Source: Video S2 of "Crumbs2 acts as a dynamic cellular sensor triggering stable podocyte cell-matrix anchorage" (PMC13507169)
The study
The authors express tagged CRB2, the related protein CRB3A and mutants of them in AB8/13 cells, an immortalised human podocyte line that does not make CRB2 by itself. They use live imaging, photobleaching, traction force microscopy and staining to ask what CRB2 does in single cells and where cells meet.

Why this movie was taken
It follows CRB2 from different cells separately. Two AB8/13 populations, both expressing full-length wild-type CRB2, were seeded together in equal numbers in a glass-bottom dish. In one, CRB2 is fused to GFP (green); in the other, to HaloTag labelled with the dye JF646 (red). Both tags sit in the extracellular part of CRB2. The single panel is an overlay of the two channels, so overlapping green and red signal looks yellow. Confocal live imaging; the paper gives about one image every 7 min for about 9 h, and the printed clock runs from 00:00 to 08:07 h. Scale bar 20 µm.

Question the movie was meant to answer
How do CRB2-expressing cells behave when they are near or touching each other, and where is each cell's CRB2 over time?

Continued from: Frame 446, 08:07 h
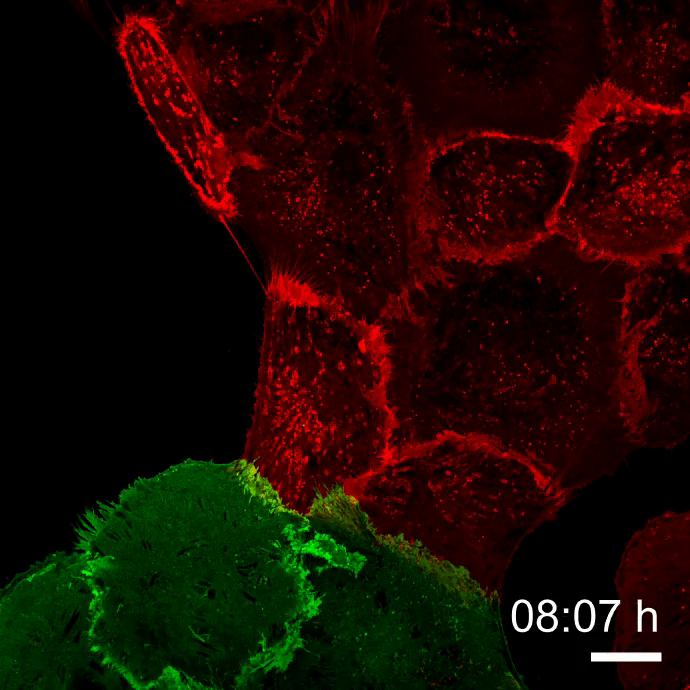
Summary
In these podocytes, CRB2 spreads over the plasma membrane and appears brightest where membrane ruffles, folds or meets a neighbour. Free edges cycle between lamellipodia and CRB2-coated retraction fibres, probably through alternating actin assembly and actomyosin contraction. The upper GFP cell draws its edge back from the Halo island twice, at 00:06 and 00:26, with fibres still bridging the gap each time, and is clear of it at 00:32. It re-engages at 00:39, and this contact lasts to 08:07. Its overlap lengthens to about 45 µm by 01:45 and 60 µm by 05:03, while the nearby free edge keeps cycling. A GFP-CRB2 tongue slides over the Halo tip after 03:57, frays by 05:03, then refills. The adjoining GFP cell touches the tip at 05:29 and builds a second overlap, about 22 µm long by 08:07. The dim Halo cell withdraws from its GFP neighbours and recedes out of view; the mixed fibres it leaves are nearly gone by 07:08. Inside the island, cells change shape and borders shift, but most neighbours stay joined. Adhesion molecules other than CRB2 could hold these contacts.

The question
The movie answers this partly. Behaviour is clear: CRB2 cells touch, may retract and return, then hold contacts for hours while their membranes overlap (00:39–08:07). They neither repel lastingly nor merge. Location is also fairly clear: each cell's CRB2 covers its own membrane, and the two pools coincide mainly at contacts (02:51, 05:03, 08:07), with no obvious wholesale exchange. Along the mature seam, GFP-CRB2 is about twice as bright as in the adjoining lamella, but Halo-CRB2 stays near its own cell's level. That one-sided rise fits a folded GFP margin lying against the Halo cell at least as well as binding between the pools. In the companion Video S1, CRB2 cells also spread over CRB2-negative mCherry cells, so overlap does not need CRB2 on both sides; CRB2 there is no brighter than elsewhere on the cell, but about twice as bright at a border between two CRB2 cells. Both cells there carry the same tag, so two stacked membranes could account for the doubling. Neither movie shows that CRB2 binds CRB2 across cells or causes the stability.

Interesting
1. Slits in the GFP cells lack CRB2 and stay nearly fixed as edges move (00:19, 00:46). CRB2's large extracellular region may be excluded from tight substrate adhesions. The gaps are clear, but the explanation is a guess. Paxillin co-imaging and a CRB2 mutant lacking that region would test it.

2. Branched fibres carrying both CRB2 pools lie on the GFP side as the dim Halo cell withdraws (03:37–05:03), then shrink and are nearly gone by 07:08, after that cell has left the field. They may be pulled along with it, detach, or be engulfed. In other cells, retraction fibres bear migrasomes that neighbours can take up, and podocytes release migrasomes when stressed [PMC9023195]; none is identified here. I am moderately sure they are retraction fibres and unsure of their fate. Fast z-stacks of a wider field with membrane and endosome markers would help.

3. Protrusion travels along the upper GFP cell's margin, leaving combs roughly every 30–40 min at first, then irregularly, while contact restrains the edge only locally. This suggests actin waves coupled to adhesion. The cycling is certain; the wave is probable. Rac and Rho biosensors, Arp2/3 or myosin inhibition, and CRB2-negative controls would test it.

